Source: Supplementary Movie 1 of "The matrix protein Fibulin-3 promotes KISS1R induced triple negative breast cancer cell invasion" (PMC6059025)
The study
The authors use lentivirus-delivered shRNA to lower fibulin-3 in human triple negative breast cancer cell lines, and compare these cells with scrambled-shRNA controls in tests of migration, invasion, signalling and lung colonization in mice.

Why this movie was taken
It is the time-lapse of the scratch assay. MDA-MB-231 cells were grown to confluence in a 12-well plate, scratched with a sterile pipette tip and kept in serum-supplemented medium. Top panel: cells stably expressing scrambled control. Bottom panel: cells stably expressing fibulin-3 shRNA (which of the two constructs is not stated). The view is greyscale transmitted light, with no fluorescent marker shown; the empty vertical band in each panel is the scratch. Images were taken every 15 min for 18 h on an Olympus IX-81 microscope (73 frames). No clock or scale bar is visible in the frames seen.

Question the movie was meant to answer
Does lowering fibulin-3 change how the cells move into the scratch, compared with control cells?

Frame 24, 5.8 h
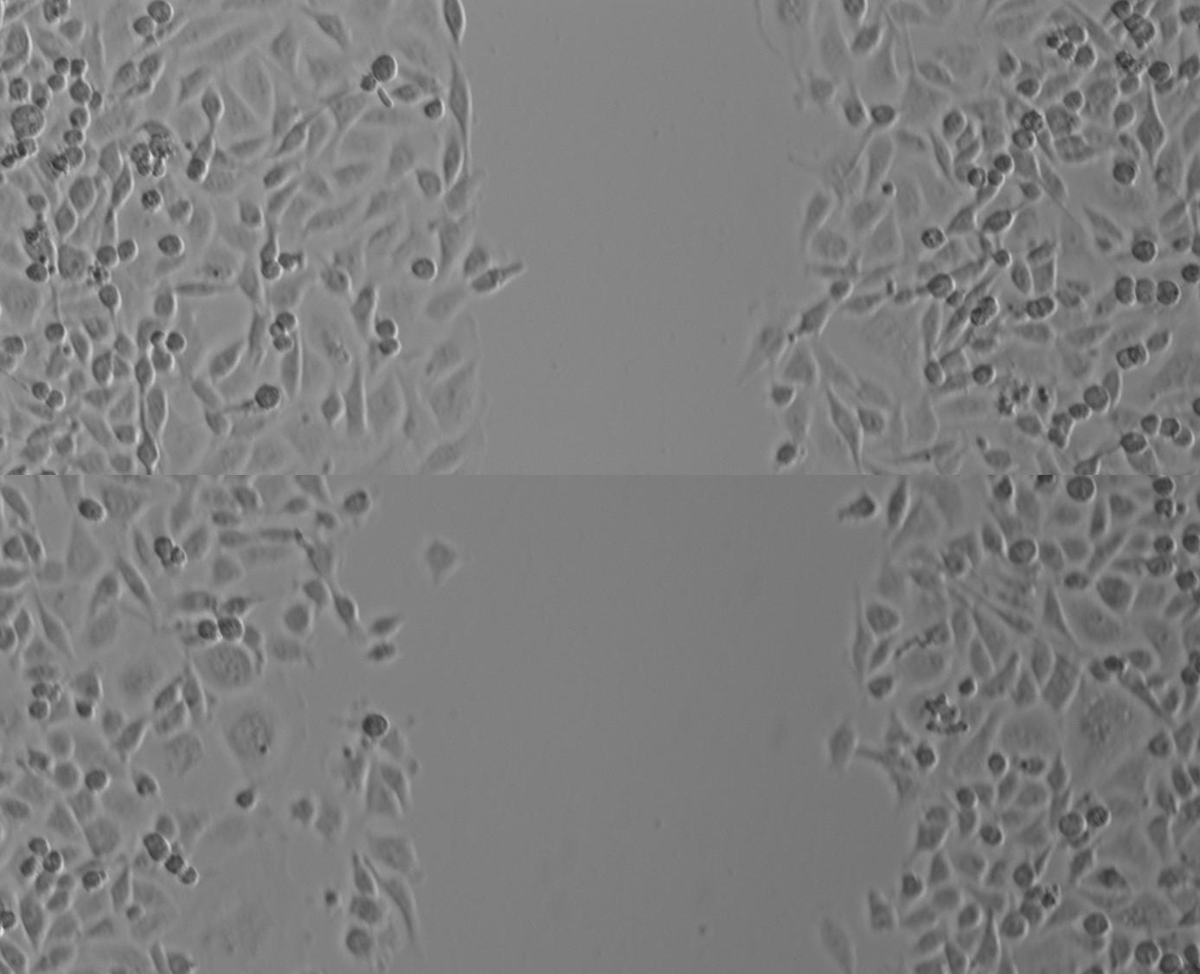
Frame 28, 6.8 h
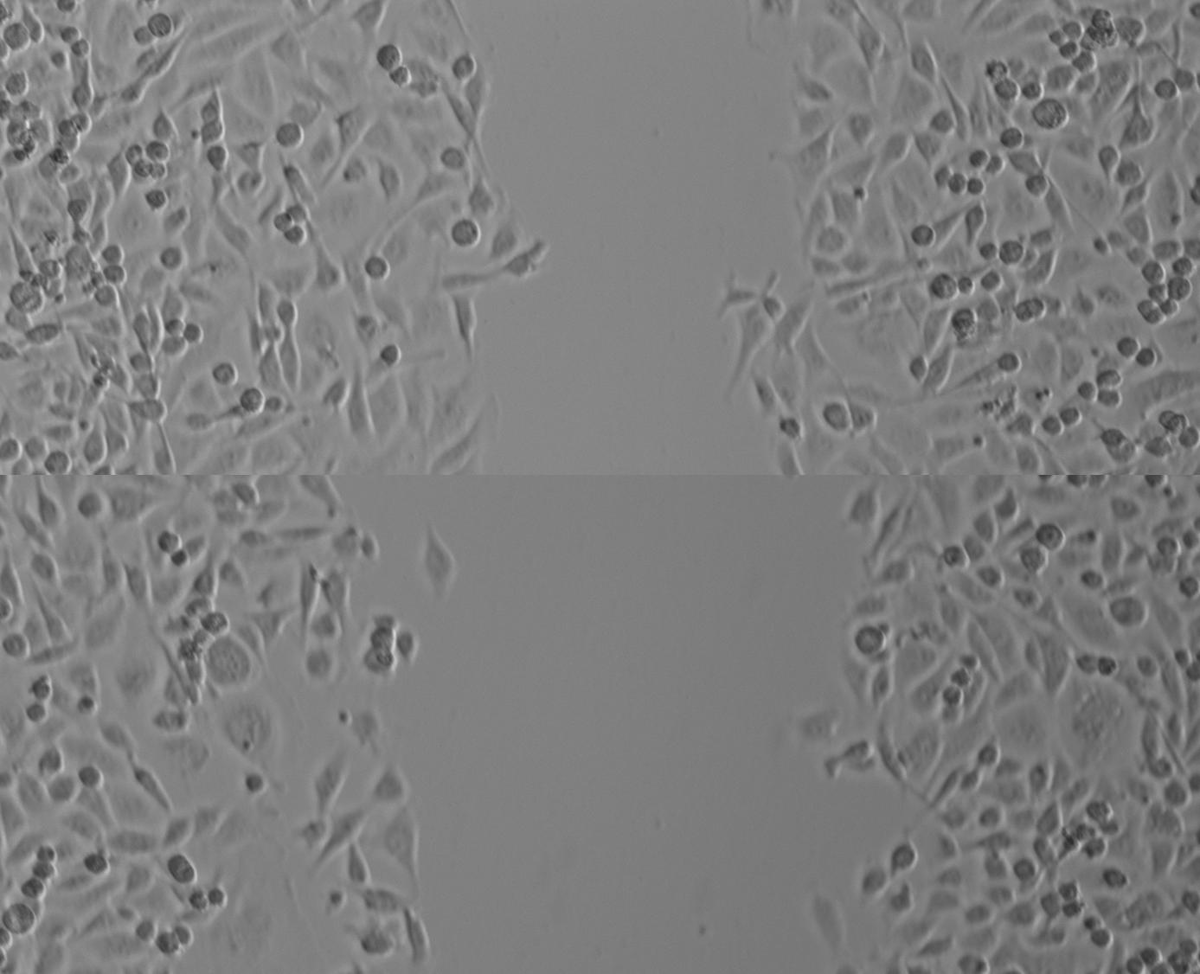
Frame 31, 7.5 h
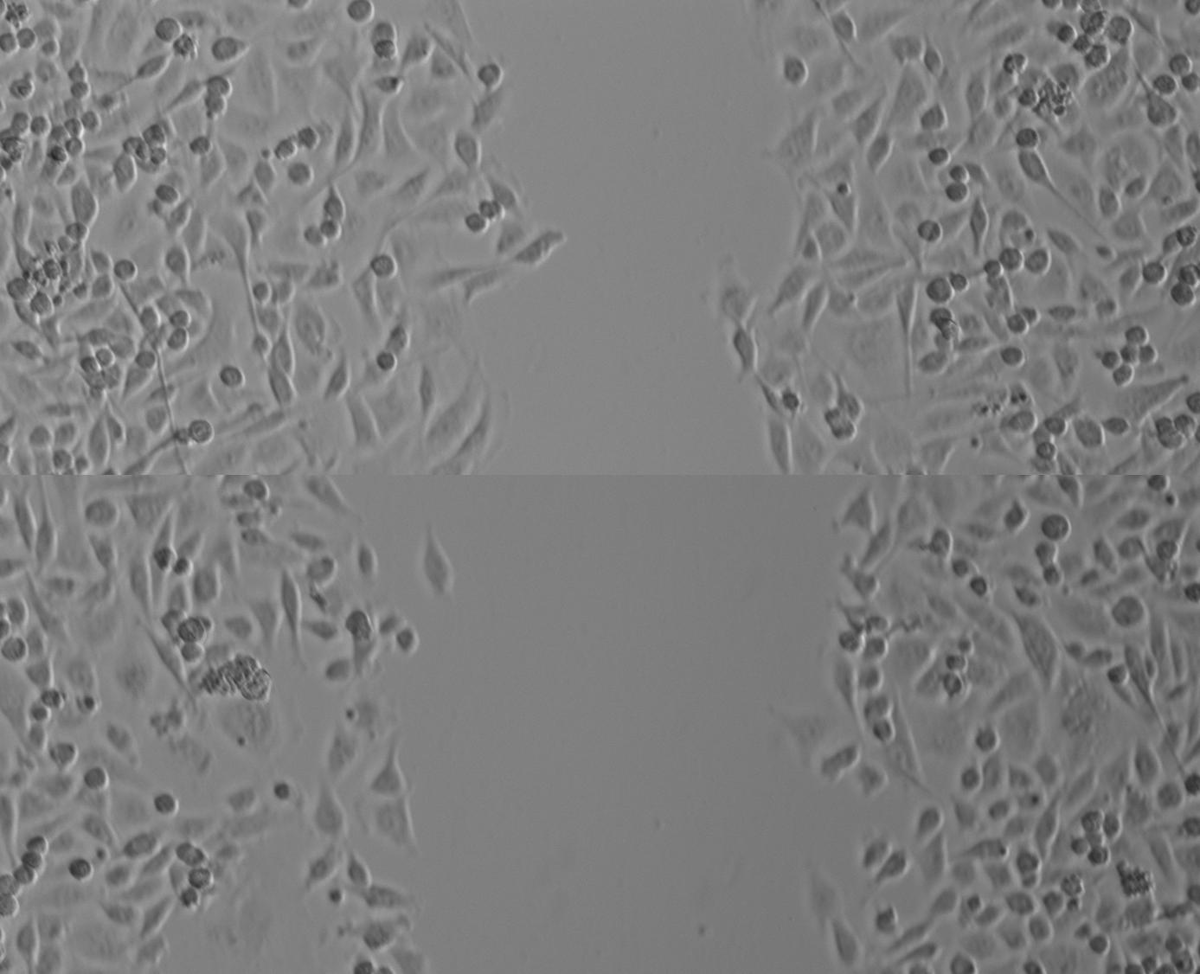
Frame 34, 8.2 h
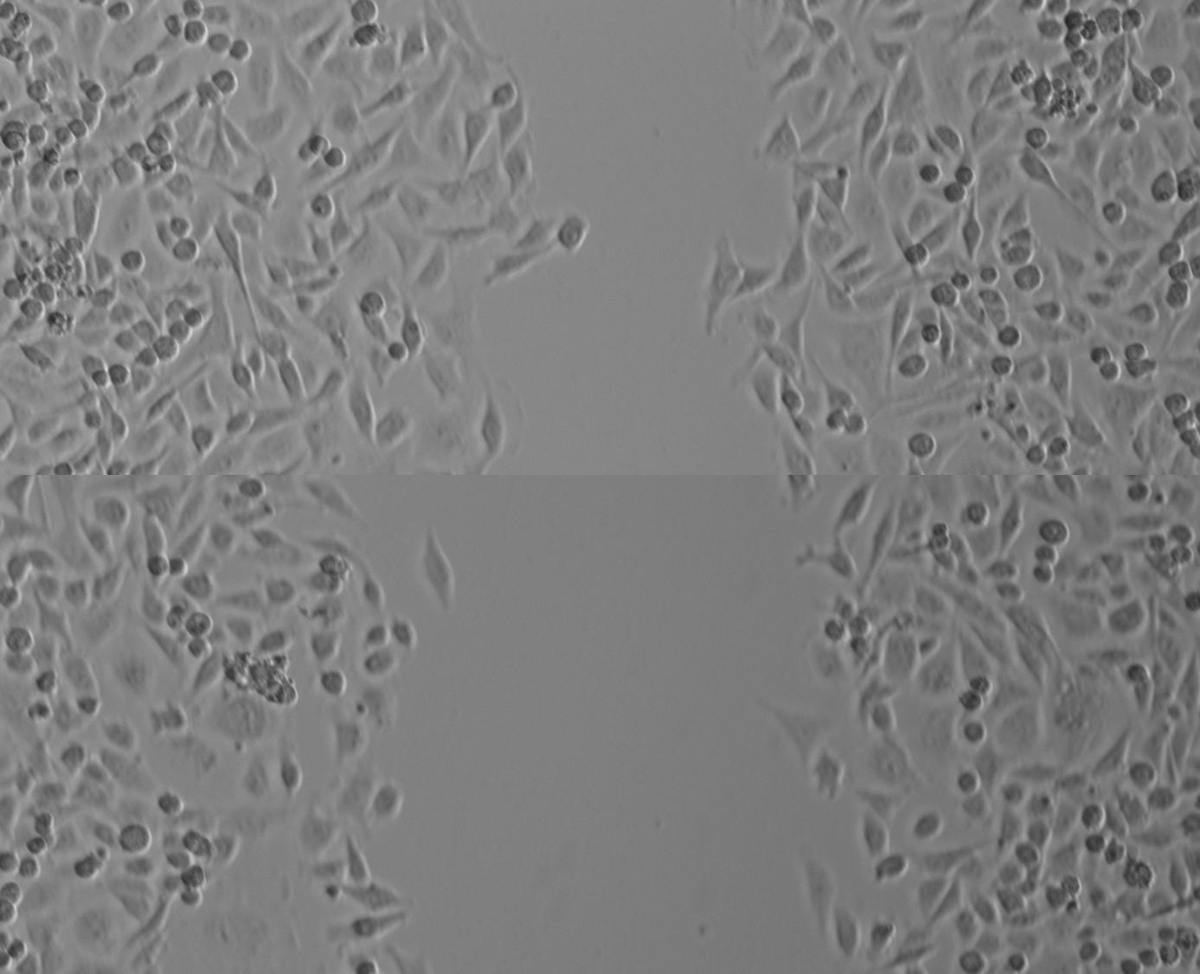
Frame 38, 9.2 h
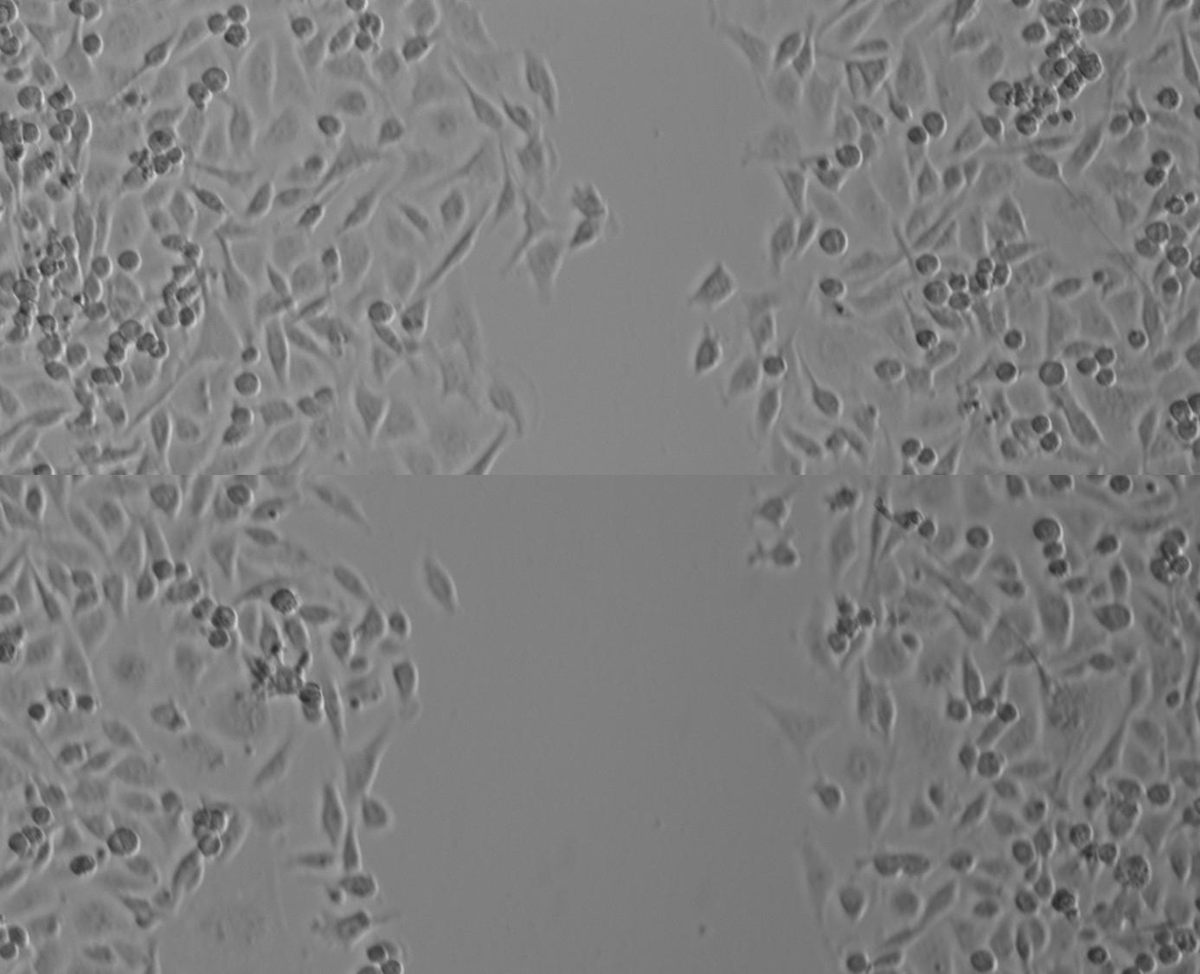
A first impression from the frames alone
Knockdown left edge travels early, then almost stops, while the opposite edge keeps moving. Seen: the left knockdown front makes most of its 18 h advance in about the first 5 h. It gains almost nothing to about 10 h and only a little afterwards, although its cells keep protruding, dividing and elongating. The right front keeps advancing slowly. Both edges share medium, serum and shRNA, so loss of soluble fibulin-3 alone does not easily explain the difference. Inference: the sparse left sheet may exhaust crowding or contact-inhibition pressure, the matrix on the two sides of the scratch may differ, or an initial spreading phase may be intact while sustained migration fails.

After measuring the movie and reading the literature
One wound edge pauses for hours, then resumes
In the single fibulin-3 knockdown wound filmed, the left edge really does pause between about 5 and 10 hours while the right edge keeps going, but the right edge had started late, the left edge recovers, and by 18 hours the two have filled similar areas, so this one wound shows a temporary, uneven pause of unknown cause and not a lasting failure of migration.

What cannot be tested comes first: the file holds one wound per condition, so neither replication nor dependence on fibulin-3 can be checked.

A scratch wound has two edges, and the paper measures only the width between them. The first reader saw the left knockdown edge run early and then almost stop while the right kept going.

The pause is real, in 1 of 4 edges filmed. The left front gained 76 px in 5 h, then 10 px by 10 h, while the right gained 33 and then 71. Covered area shows the same. Neither control edge paused like this before its gap closed. Drift is about 2 px and no frames repeat.

The rest of the description does not hold. The left edge resumes: 37% of its advance comes after 10 h, and from 10 to 18 h both edges fill equal area, 46 units each. The right edge was not steady, scarcely moving for 2.5 h. At 18 h the areas are similar (106 against 122), though the left front remains 35 px behind.

Is it ordinary unevenness? The evidence is mixed. Two of four left bands lost ground between 5 and 10 h while another gained 63 units, the left-right difference there is not significant over bands (p=0.115, 0.078), and 1 of 8 control bands also paused. But resampling control bands gives a whole-edge pause this deep in 0.1% or less of draws. So it exceeds the unevenness of the one control wound filmed; whether knockdown or a peculiar field is responsible is open. I favour local unevenness at about 60%.

Mechanisms fare poorly. Left density falls and a hollow containing very flat giant cells opens behind the front during the pause, then fills. One giant cell stayed put. Yet neither density nor empty space predicts later advance in bands of either panel, and a left band with a giant cell and as much empty space advanced well. 'Initial spreading intact, sustained migration lost' is contradicted by the recovery and by the right edge doing the reverse. Matrix or scrape differences remain untested. Optical flow disagrees with the front in the second half of the pause.

The paper shows slower pooled closure at 6, 12 and 18 h and no edge analysis; its supplement adds nothing on edges. The nearest paper opened finds left and right MDA-MB-231 edges equal when five experiments are pooled. I found no report of this particular pause in seven literature searches. It is a caution against reading single-edge kinetics from one wound.

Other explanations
1. Knockdown makes fronts more uneven or less coherent, about 10%. For: only the left knockdown edge paused and the control null does not reproduce it. Against: 1 of 2 knockdown edges, one wound; no rescue.
2. Loss of crowding pressure in a sparse left sheet (first reader), about 10%. For: left density 10.4 falls to 6.8 per 10^4 px2 by 5 h and is 9.6 at 9 h, right 12.2 to 10.8. Against: density does not predict the next 2.5 h of advance in bands (knockdown rho=0.02, n=56; control rho=0.06, n=40); at 10 h density reads 7.5 again just before advance resumes; the denser right edge starts late. Counts miss some flat cells.
3. Different matrix or scrape damage on the two sides, about 15%. For: the right edge's early lag. Untested: transmitted light does not show matrix.
4. Initial spreading intact, sustained migration lost (first reader), about 3%. Against: left resumes and the right edge does the reverse; pooled curves show knockdown already slower at 6 h and still closing to 18 h (Fig. 3D).
5. Segmentation or drift as sole cause, about 2%. Against: checks, and visible by eye.
6. Cells simply stopped moving, rejected: optical-flow speed in the left edge zone is highest at 5-7.5 h (24.7 px/h) while inward velocity is only 1.2 px/h. However, flow also picks up shape change, and it shows inward 5.9 px/h at 7.5-10 h, when the front itself was still, so flow and front do not agree in the second half of the pause.

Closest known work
Nearest: PMC7177698 (opened). MDA-MB-231 wound assay with left-boundary and right-boundary cells tracked separately; left and right migrate equally without an imposed gradient (five pooled experiments) and unequally under a pH gradient. Same: cell line, per-edge comparison. Left as new: a temporary pause of one edge in one fibulin-3 knockdown wound with no imposed gradient, which may be chance.
PMC5990758 (opened passages): collective velocity falls with density, and velocity waves (about 2 h) slow and speed the sheet. Same: uneven velocity in time. Differs: confluent strips, shorter period; it gives no support for sparse sheets stalling.
PMC8918985 (opened passages): leaders with poorly attached followers show reduced but non-significant speed in fish keratocytes. Same: followers may affect leaders. Differs: cell type.
PMC4208362 (opened passages): care needed with short-time leading-edge data; no left-right comparison in the passages read.
PMC4185435 (opened passages): scratch assays as stochastic spreading; no edge pause in the passages read.
PMC10464081 and PMC4690326: search listings only, not opened.

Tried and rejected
Density as band-level predictor of advance: no correlation. Empty space behind the front as predictor: no correlation, against the follower-refilling idea. Repeated frames and drift: excluded for the bottom panel to frame 67. Lasting left-right asymmetry in covered area: not found. Control-band null: came out against pure control-like unevenness. Tracks of the two upper giant cells discarded: scores fell to about 0.3 and the tracker jumped. Micrometres not used: the movie has no scale. Replicates, second shRNA and rescue: cannot be run.

